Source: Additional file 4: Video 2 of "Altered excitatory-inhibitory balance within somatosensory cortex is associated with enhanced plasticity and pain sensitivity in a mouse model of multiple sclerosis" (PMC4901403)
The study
The authors use a mouse model of multiple sclerosis, MOG35-55-induced experimental autoimmune encephalomyelitis (EAE), to examine function and structure of the primary somatosensory cortex (S1), and test the antidepressant phenelzine (PLZ).

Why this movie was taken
It gives representative S1 responses to vibration of the left hindlimb at clinical onset of EAE. Urethane-anaesthetised female C57/BL6 mice were imaged through thinned skull over right S1. The signal is endogenous green flavoprotein fluorescence, an index of neuronal energy metabolism, pseudocoloured as % change from pre-stimulus baseline (apparently black/blue low, red high; no colour bar in the frames seen). Labels name the group: CFA-VEH (adjuvant-only control, vehicle), CFA-PLZ, EAE-VEH, EAE-PLZ; treatment was daily from day 7. Groups seem to play one after another, first CFA-VEH and last EAE-PLZ; the middle order is unsure. Recordings were 31 frames at 5 Hz (6 s), averaged over up to 40 trials, with a 1 s, 100 Hz stimulus starting after the first second. How movie frames map onto these is not stated. No clock or scale bar seen.

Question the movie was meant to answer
Does the cortical signal change after hindlimb vibration, where, how strongly and for how long, and do the four groups differ?

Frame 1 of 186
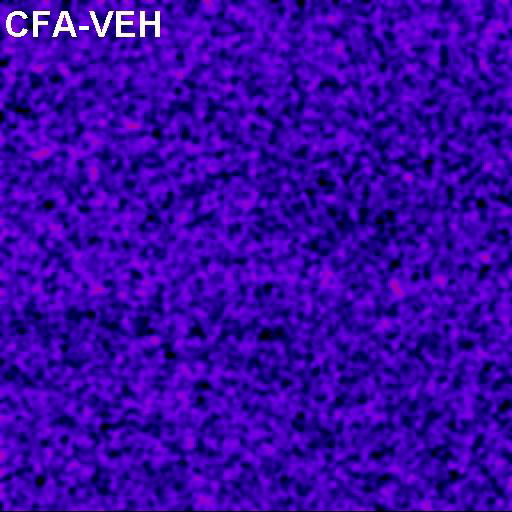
The right S1 cortex of this CFA-VEH control appears to be at rest, with no hindlimb response yet. Flavoprotein signal stays near baseline across the field, and its fine speckle forms no coherent patch. That grain is probably residual noise in a small percent-change signal, not individual active cells. This frame is one of those averaged to make the baseline, so some of its evenness is built in.

From other work, shaking a mouse limb at 100 Hz probably excites a mix of touch and proprioceptive receptors (PMC8084136), many with large myelinated axons that ascend the dorsal columns. The signal crosses in the brainstem and reaches right S1 through the thalamus. Cortical neurons and their synapses then depolarise, calcium enters, and ion pumping raises ATP demand. Mitochondria speed up electron transport, and their flavoproteins become more oxidised and fluoresce more. The signal therefore reports the metabolic cost of population activity, much of it synaptic, rather than spikes, and haemoglobin absorption shapes its later phase (PMC5759369).

The adjuvant-only mouse has immune stimulation without the MOG-directed attack on myelin, so it sets the reference. EAE could weaken the response by slowing ascending axons, or enlarge it by loosening cortical inhibition; in motor cortex, parvalbumin interneurons are lost in severe but not mild EAE (PMC4055863). Phenelzine, which raises monoamines and GABA (PMC8732914), could alter that balance. The test is where the hindlimb area activates, how strongly, how far activity spreads and how quickly it subsides.

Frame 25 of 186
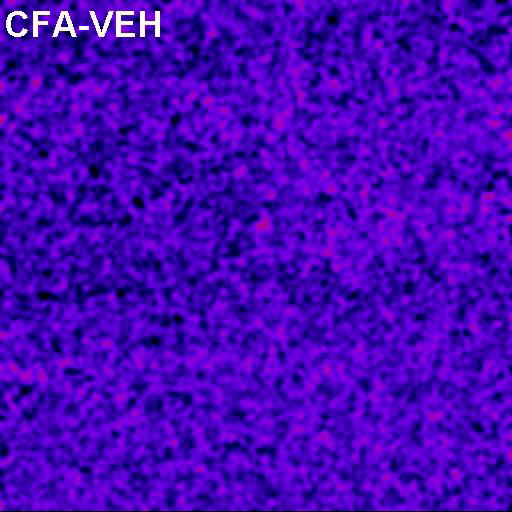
The control cortex has answered the hindlimb vibration with a brief burst of oxidative metabolism, gone through a longer low phase, and returned near baseline. A faint patch, probably the hindlimb area of S1, appears at frame 4 and is strong by frame 5, with a weaker rise around it that may reflect horizontal spread through cortical connections. The patch stays in place and is down to about a third of its peak by frame 9. If recorded time points are 0.2 s apart, it spends about 1 s above half its peak, close to the length of the vibration, as expected if mitochondrial demand follows synaptic drive.

From frame 11 the signal is below baseline, most steadily along one flank of the former patch, where it stays low to about frame 20. In other work such a dark phase follows even in slices without blood flow, as flavoproteins are re-reduced (PMC5130181); in vivo, haemoglobin absorption adds to it (PMC5759369). The off-centre dip suggests a vascular contribution, so it need not mean neuronal inhibition, though straight midline edges at frames 4 and 10 suggest camera offsets too.

The flank eases at frame 21 and is near baseline at frames 22 to 24, so this example recovers within its recording. Frame 25, even and with low frame-1-like grain, is a restart.

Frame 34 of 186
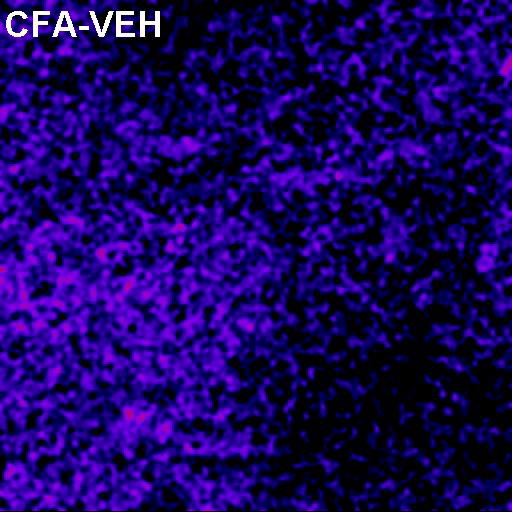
The control cortex shows the same rise and slower decline again, because the same recording is being replayed with different time points left out. Frame 25 was therefore a restart, and this pass adds time points but no independent trial.

One time point is skipped between frames 27 and 28, and by frame 28 the presumed hindlimb area already stands well above its surround. By frame 29 the core is at its peak, consistent with dense thalamic input and local recurrent excitation driving mitochondrial flavoprotein oxidation. The surround is strongest one time point later, at frame 30. Horizontal spread would give that lag, but so would a small shared brightness shift, and no travelling wave is resolved. A narrow dim strip through the core probably marks an absorbing surface vessel. A separate zone well away from the core also rises, nearly half as strongly, perhaps a connected cortical area, though its identity is uncertain.

The surround fades first: by frame 31 one flank is near baseline while the core keeps about two thirds of its peak. By frame 33 that flank is below baseline as the core still holds a weak signal, and by frame 34 the dip deepens and widens. This mismatch again favours blood absorption plus flavoprotein re-reduction over neuronal silencing.

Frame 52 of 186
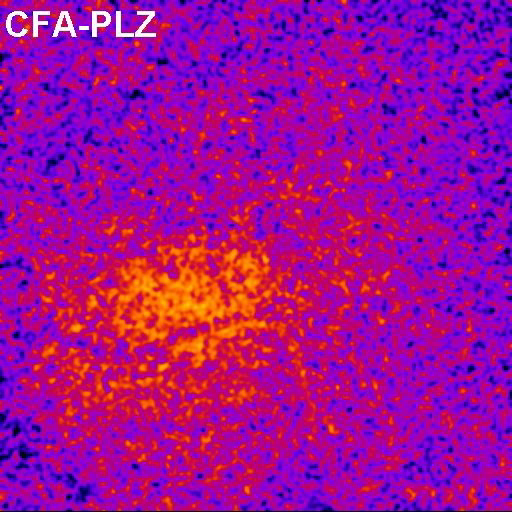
The control cortex recovers from its low phase, and then a phenelzine-treated mouse without EAE answers the same vibration. In CFA-VEH the flank deficit holds almost unchanged through frame 43, then lifts over frames 44 to 46 until the signal is near baseline across most of the field at 46 and 47. A return that is flat for several seconds and then quick does not follow one clean metabolic decay. Falling blood volume, a slow change in tissue redox state or a shared brightness shift could produce it.

CFA-PLZ begins at frame 48 and stays near baseline through frame 50. A weak core, presumably the hindlimb area, appears at frame 51, and by frame 52 it shows strong flavoprotein oxidation, with a weaker rise over much of the surrounding cortex. One time point is skipped between those frames. The core appears at the same recorded time point as in CFA-VEH and is about as strong, so the ascending pathway and local mitochondria respond much as in the control. Phenelzine, known to raise GABA and monoamines, has not abolished the response, and thalamic drive still recruits S1. The broad surround could reflect horizontal connections, though scattered light may widen it. Whether duration differs from control remains open.

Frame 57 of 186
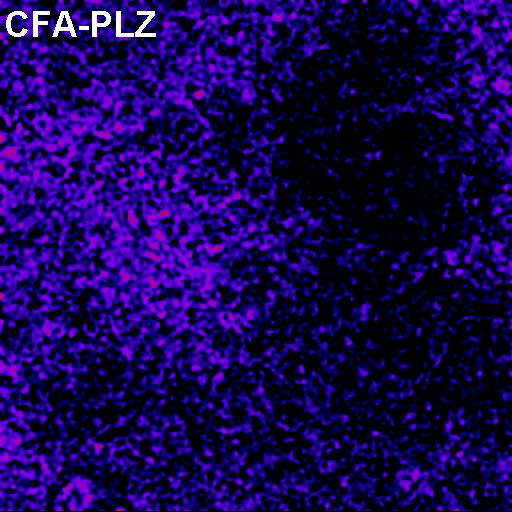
The phenelzine-treated control cortex leaves its oxidative peak, and the surround withdraws before the core. Between frames 52 and 54 the presumed hindlimb core keeps almost all of its strength while the weaker rise around it shrinks, most clearly on the flank that later darkens. Thalamic and recurrent synaptic input probably keeps mitochondrial demand high in the core as the weaker surrounding drive wanes.

By frame 55 the core has fallen to about a third of its peak and the surround to near baseline. The drop looks abrupt partly because the movie skips a time point here, so it spans about 0.4 s. It also falls about 1 s after the response began, when a 1 s vibration should be ending, so loss of thalamic drive is a sufficient cause in the core.

The core still stands above its surround through frame 57, although it is itself back at baseline by then, while the flank sinks well below. As in CFA-VEH, flavoprotein re-reduction and blood absorption could explain this, but the deficit's nearly straight edge near the field's midline at frame 56 is probably partly a camera offset, which makes its extent unreliable. Phenelzine has not visibly changed the order of events.

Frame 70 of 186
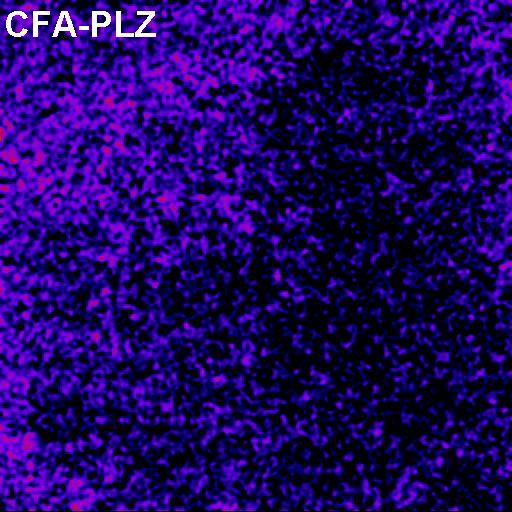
The hindlimb cortex of this phenelzine-treated control has finished its oxidative burst, and the slower below-baseline phase now dominates. The presumed core still stood out at frame 57 but hardly differs from its surround by frame 59, so mitochondrial flavoproteins there have probably been re-reduced as synaptic demand fell. The former core is itself well below baseline by frame 58 and stays so through frame 70, more than 2 s.

The flank deficit was already deep at frame 57 and reaches its lowest around frames 58 to 60, as the core disappears; much of it lies at the bottom of the display scale, so its true depth is hidden. It begins to lift at frame 62 but persists at frame 70. That slow easing suits haemoglobin absorption during a blood-volume rise, together with flavoprotein re-reduction, better than continuing neuronal silence.

The opposite side stays relatively high, but it brightens slightly at frame 66, drops at 68 and partly rebounds at 70, so this is not clear renewed activity. Straight borders along the midlines at frames 59 and 66 suggest camera offsets contribute. CFA-VEH had returned near baseline by the end of its recording, whereas this mouse has not; one example of each cannot credit that to phenelzine.

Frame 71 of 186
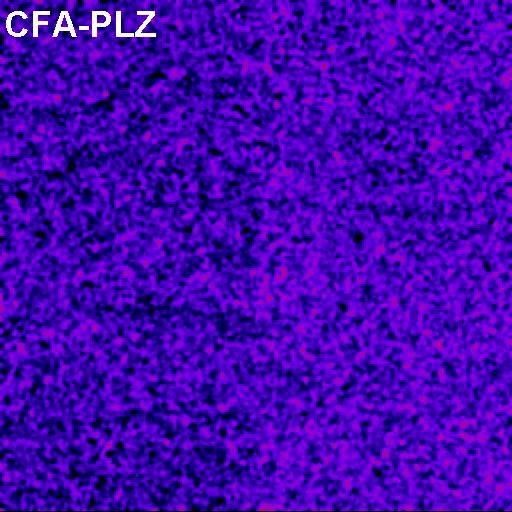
The phenelzine-treated control cortex is back at its resting metabolic state because the recording has restarted before the next vibration, not because the tissue recovered. Between frames 70 and 71 the flank deficit and the undershoot in the former core disappear, leaving fine, nearly even grain across the field. Blood volume and mitochondrial redox state had been drifting over many frames, so they would not reset across S1 in one step. Full recovery after the burst is therefore still unseen in this group, unlike CFA-VEH, whose signal was near baseline before its restart.

No hindlimb patch stands out yet; the slight difference between the two halves of the field ends near the midline and is probably a camera offset. Because the signal is a percent change from each mouse's own baseline, and this frame belongs to that baseline, its evenness cannot show whether phenelzine, known to raise GABA and monoamines, alters resting cortical metabolism. Only the evoked change can be compared between groups.

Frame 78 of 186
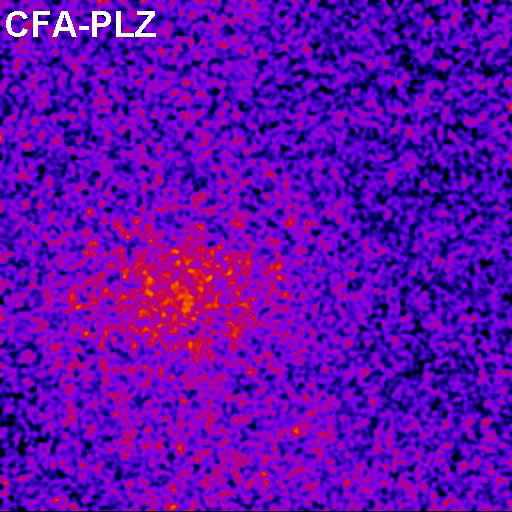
The hindlimb response of the phenelzine-treated control plays again from the same recording, now showing time points the first pass left out. S1 holds near baseline through frame 73, and a weak core appears at frame 74. At frame 75 the presumed hindlimb core has reached about three quarters of its strength while its surround lags, and at frame 76 the core is near its peak with a broad surround. That order fits thalamic input raising ATP demand first in its main target, with horizontal connections or scattered light filling in around it. The surround on the flank away from the core weakens by frame 77 while the core stays strong, which fits briefer or weaker drive outside the main thalamic target.

At frame 78 the core has fallen to about 60% of its peak. This time point was missing from the first pass, between frames 54 and 55, and it shows that the decline is graded over successive time points, as expected when vibration ends and synaptic drive fades. No lamp shift is needed to explain it. The core's straight edge at frames 75 and 77 lies on the field's midline and is probably a camera offset, not a border of the hindlimb map.

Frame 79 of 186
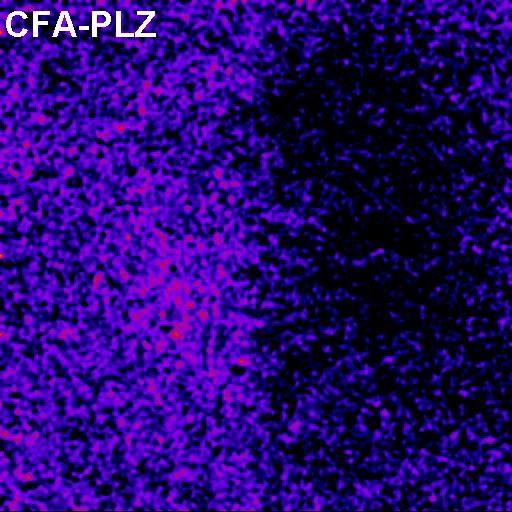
The phenelzine-treated control cortex is passing from its oxidative burst into the below-baseline phase, and its two sides part ways. The presumed hindlimb core is close to baseline at frame 79 but still stands clearly above its surround, as expected if synaptic drive is fading and mitochondrial flavoproteins are being re-reduced. The flank away from the core, still above baseline one frame earlier, now lies well below it.

The movie skips a time point here, so the flank's fall spans about 0.4 s; the missing point, shown at frame 55, lies between the two. The fall is therefore quick but graded, which leaves room for blood absorption and redox change. Its nearly straight edge near the middle of the field again suggests that a camera offset adds to it. Yet the deficit is deepest in the middle of the flank and eases toward its outer margin, which a uniform offset would not produce. Frame 79 is the same time point as frame 56, so it adds no independent evidence about phenelzine.

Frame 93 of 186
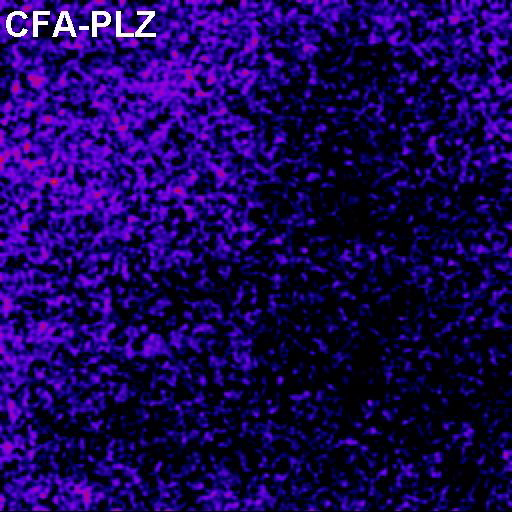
The hindlimb cortex of the phenelzine-treated control moves from its oxidative burst into a sustained undershoot, and the former core takes part. The core stood out at frame 79 but has nearly gone by frame 81 and is then below baseline, so mitochondrial flavoproteins there have probably been re-reduced as synaptic demand fell. It goes on sinking slowly, and by frame 93 that tissue is dimmer than the cortex on the side away from the flank deficit. In other work such a dark phase occurs even without blood flow (PMC5130181), and in the living cortex haemoglobin absorption adds to it (PMC5759369).

The flank is lowest near frames 81 to 83, close to the bottom of the display scale, then partly recovers but stays low through frame 93. This fast fall and slow, incomplete return fit a metabolic and vascular aftermath better than continued neuronal silencing. Frame 93 is a time point missing from the first pass, and it is still low across most of the field. The relatively high region ends near the field's midlines, suggesting camera-quadrant offsets, so its extent and any phenelzine effect remain uncertain.

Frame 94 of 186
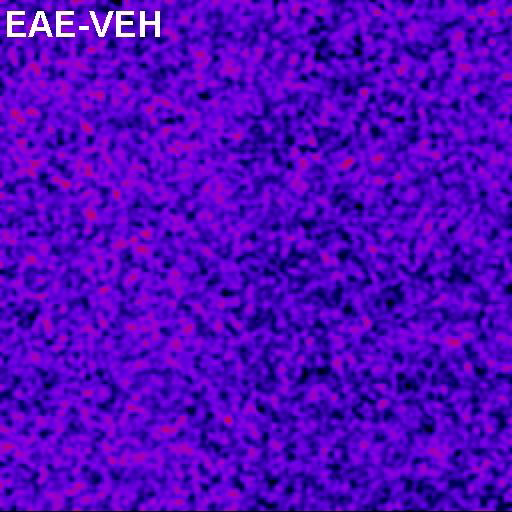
The cortex is now that of an untreated EAE mouse at clinical onset, and S1 appears to be at rest before the hindlimb is vibrated. The undershoot seen at frame 93 belonged to the CFA-PLZ mouse, so its disappearance is a change of animal, not recovery. Flavoprotein signal is nearly even across the field, with fine grain and no hindlimb patch. The slightly lower signal on one side is too faint to call a response.

This even start does not mean that resting metabolism is normal in EAE, because each mouse is scaled to its own baseline. In other work, T cells and macrophages at this stage damage myelin and axons, mainly in the spinal cord, which could weaken or desynchronise dorsal-column input. Cytokines and microglia can also disturb cortical synapses and inhibition, which could instead enlarge and prolong the response. The coming burst, compared with CFA-VEH, should show which effect dominates in this example.

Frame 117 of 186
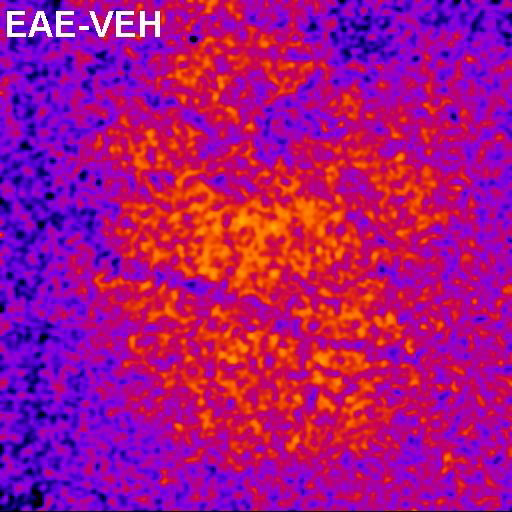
Untreated EAE cortex answers the vibration with a large, wide and unusually persistent oxidative burst. The presumed hindlimb core appears at frame 97, and from frame 100 to 103 much of it is at the top of the display scale, hiding the true peak. Its shown peak is already more than twice that of either control. Strong flavoprotein oxidation extends well beyond the core: about half the field exceeds the level that only the control's core reached. Branching dim lines are probably surface vessels. Enough ascending input therefore reaches S1 to drive it hard, although some myelin or axon damage is not excluded.

The core stays above half its peak for about 2 s, against 1 s in CFA-VEH. The steep decline runs from about frame 104 to 109 and removes most of the core's lead over its surround. What persists to frame 117 is a broad plateau at about a third of the core's peak, with only one outer margin near baseline. Weakened inhibition would fit breadth and duration; in olfactory bulb slices, blocking GABA-A receptors enlarges and spreads this signal (PMC5130181). Slower re-reduction, a smaller blood-volume response or drift could also sustain the plateau, and one example cannot separate these.

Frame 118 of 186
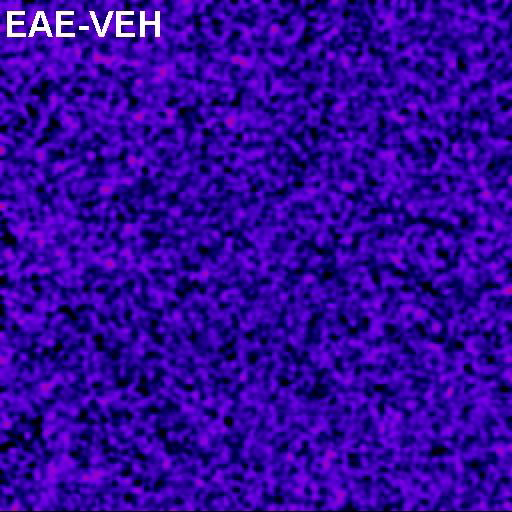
The EAE cortex had not finished its response: the return to baseline at frame 118 is a restart of the recording, so full recovery remains unseen. Flavoprotein signal was still raised in the hindlimb core and surround at frame 117, on a plateau that had not fallen since about frame 109. Now core, surround and plateau all vanish at once, leaving the even, fine grain of the baseline period. Mitochondrial re-reduction or blood flow would hardly cancel a signal that had been steady for about 2 s in one step.

The persistence seen in this mouse is therefore a minimum, whereas CFA-VEH had already dipped below baseline and come back within its own recording. The thin dim strips crossing the active tissue have gone with the response. Steady absorption by vessels cancels in a percent-change image, so those strips probably marked blood that brightened less than the surrounding neuropil, or vessels that dilated. Whether lost inhibition, altered metabolism or slow drift sustains the plateau is still open.

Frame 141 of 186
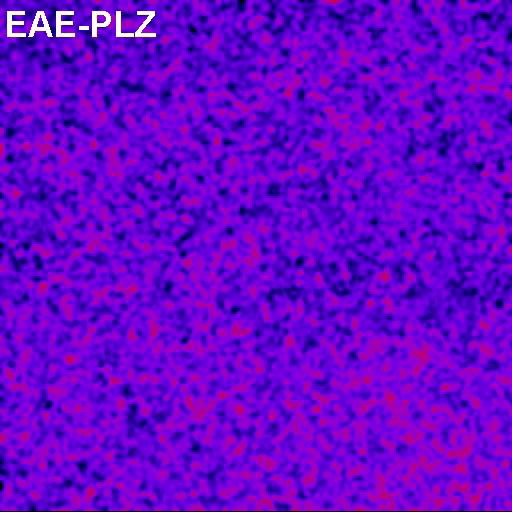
The untreated EAE cortex repeats its large, lingering oxidative burst from the same recording, and then the movie switches to a phenelzine-treated EAE mouse at rest. The hindlimb core, its surround and a separate focus beyond a dim strip are all active at frame 122 and strongest around frames 124 to 126. The separate focus rises and falls in step with the core. A weaker zone in a similar place relative to the core also rose in CFA-VEH, so it is not peculiar to EAE. It may be a connected cortical area driven through corticocortical fibres, or a second thalamic target.

By frame 133 the core has lost most of its lead over the surround, yet broad activation persists to frame 140, the last EAE-VEH frame. That fits fading thalamic drive with continuing recurrent activity or slow flavoprotein re-reduction. The outer margin stays near baseline, so the plateau is not a uniform brightness shift.

At frame 141 the EAE-PLZ cortex shows no hindlimb patch. Its even signal is a little above this mouse's own baseline average and cannot reveal resting metabolism; whether phenelzine restrains the EAE burst remains to be seen.

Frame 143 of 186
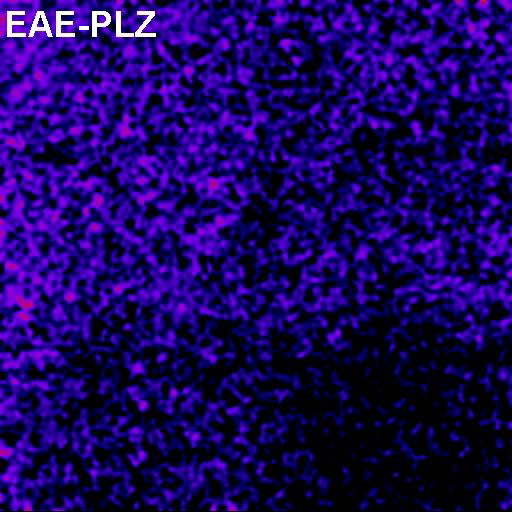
The hindlimb cortex of the phenelzine-treated EAE mouse has not visibly answered the vibration. Instead its flavoprotein signal slides downward: it is well above this mouse's baseline average at frame 141, below it across nearly the whole field at frame 142, and lower and uneven at frame 143, with one flank lowest. No bright core forms. The other groups responded around their fourth or fifth frame, so this interval precedes the response, and it does not show that phenelzine suppresses it.

The first of these frames are part of the baseline, so values above and below its average are expected. A time point is skipped between each pair of these frames or close by, so the slide need not be a single jump. A fall this wide, unrelated to the hindlimb area, is unlikely to be local mitochondrial re-reduction; lamp drift, a shared blood-volume change or slow activity under urethane that averaging did not remove are likelier. The downward slide means the response will start from below baseline. A low flank before any visible response also weakens earlier readings of such deficits as purely an aftermath of activation.

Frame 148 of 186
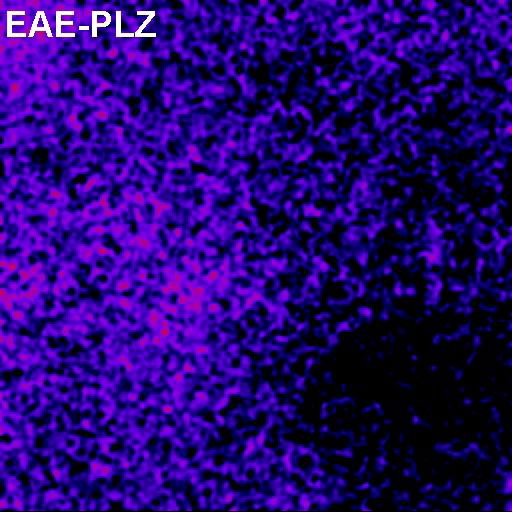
The phenelzine-treated EAE cortex now answers the vibration, but its oxidative burst is smaller and far briefer than in the untreated EAE mouse. No distinct core is seen at frame 144; at frame 145 a hindlimb core appears within a broad rise, so ascending input still recruits S1, and the quiet frames before it were not suppression. The core peaks at frame 146, weakens by 147, and only a faint patch remains at 148. It reaches less than a third of the level at which EAE-VEH left the display scale, and is above half its peak for about 0.6 s, against about 2 s there.

Phenelzine raises GABA (PMC8732914), so restored inhibition could limit recurrent excitation and shorten mitochondrial demand; monoamine, redox, immune or vascular effects remain alternatives. The peak also looks lower than in the two controls, but this mouse began its response below baseline, and measured from that start the rise is closer to theirs. The drop between frames 147 and 148 spans a skipped time point and comes as the vibration should be ending. The flank was already low at 143 and 144, and straight midline edges at 144 and 146 suggest camera offsets, so its darkness at 148 is only partly an aftermath of activation.

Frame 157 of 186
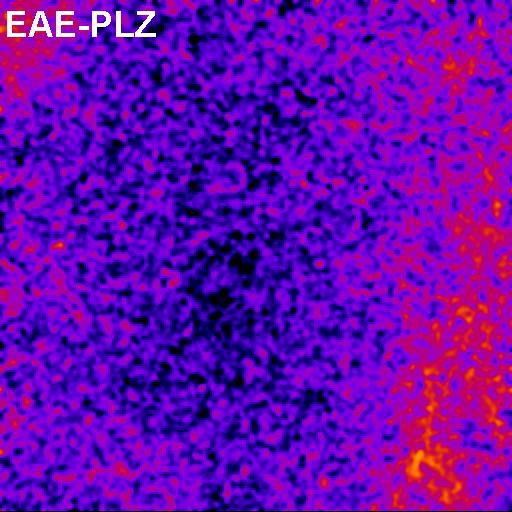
The hindlimb cortex of the phenelzine-treated EAE mouse has ended its oxidative burst and passed into an undershoot, as CFA-VEH did by its 13th frame and EAE-VEH did not within its pass. The faint core left at frame 148 is gone by 151, so synaptic demand has probably fallen and mitochondrial flavoproteins have been re-reduced.

The flank deficit is deepest near frame 151, with a straight border that suggests a camera offset. At 154 and 155 its outer margin recovers first, while the dip centres nearer the former core. That tissue stays lowest at 157, which strengthens the case for an activation-linked aftermath, probably local blood absorption plus re-reduction.

Between 155 and 157 the whole field rises, so a brightness shift or slow blood-volume change is likelier than renewed firing. The outer margin rises most, along a vessel-like line far from the core; falling blood volume there could explain it. Phenelzine's shortening of the burst fits restored inhibition but does not prove it.

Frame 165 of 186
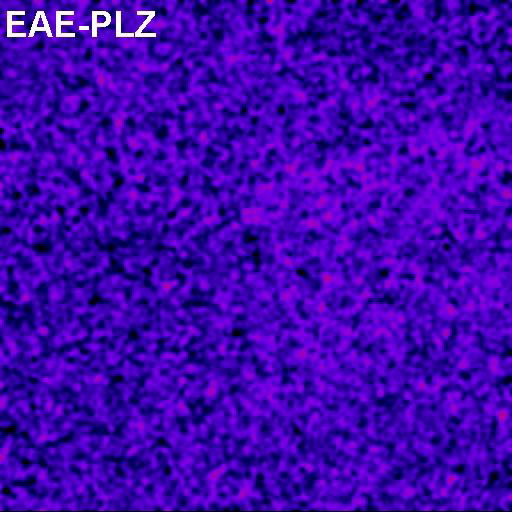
The hindlimb cortex of the phenelzine-treated EAE mouse stays in its undershoot until the recording restarts, so full recovery is not seen. At frames 158 to 160 the dip around the former core deepens and widens, becomes patchier and partly lifts by 162, then deepens again by 163, the last frame of this pass. No bright core returns, so the burst stays brief, unlike the sustained activation in EAE-VEH. A dip that is still centred on the former core more than 2 s after the oxidative signal has gone fits local blood absorption and flavoprotein re-reduction better than renewed inhibition.

The vessel-like outer margin declines gradually to about half its height between frames 157 and 161 but stays raised, which fits a slow fluctuation in blood volume there, not neuronal activity.

At frame 164 the dip and the raised margin vanish together as the recording starts over, and frame 165 shows the time point that was missing between frames 141 and 142. The field-wide fall seen there is therefore a graded slide within the baseline period, likely lamp drift or a slow shared blood-volume change. This pass replays the same data, so the coming response will add no independent evidence about phenelzine.

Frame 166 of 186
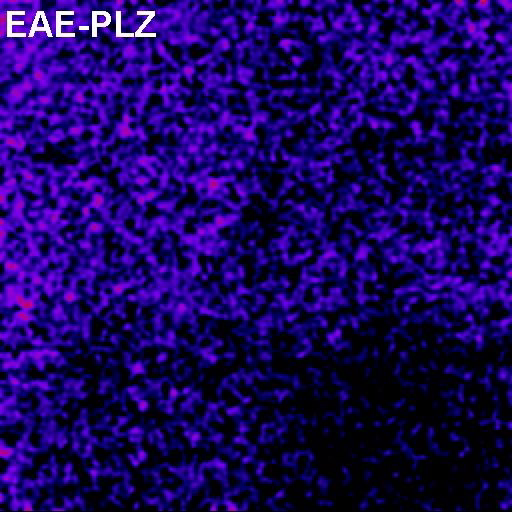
The hindlimb cortex of the phenelzine-treated EAE mouse has still not visibly answered the vibration; its signal instead goes on falling and becomes uneven across S1. From frame 165 to 166, across one skipped time point, one flank drops far below baseline, the opposite side falls much less, and only a far corner holds its level. No bright core forms. Frame 166 is the same time point as frame 143, so this adds no independent evidence.

The deficit grades across the field and does not follow a vessel, so a broad change in blood volume or tissue redox state is possible, as is uneven illumination. Mitochondria recovering from a local burst are an unlikely cause, since no burst precedes it in this pass. Spontaneous slow activity under urethane should largely average out over many trials, unless few were used. The later darkness of this flank therefore cannot be credited wholly to activation or to phenelzine.

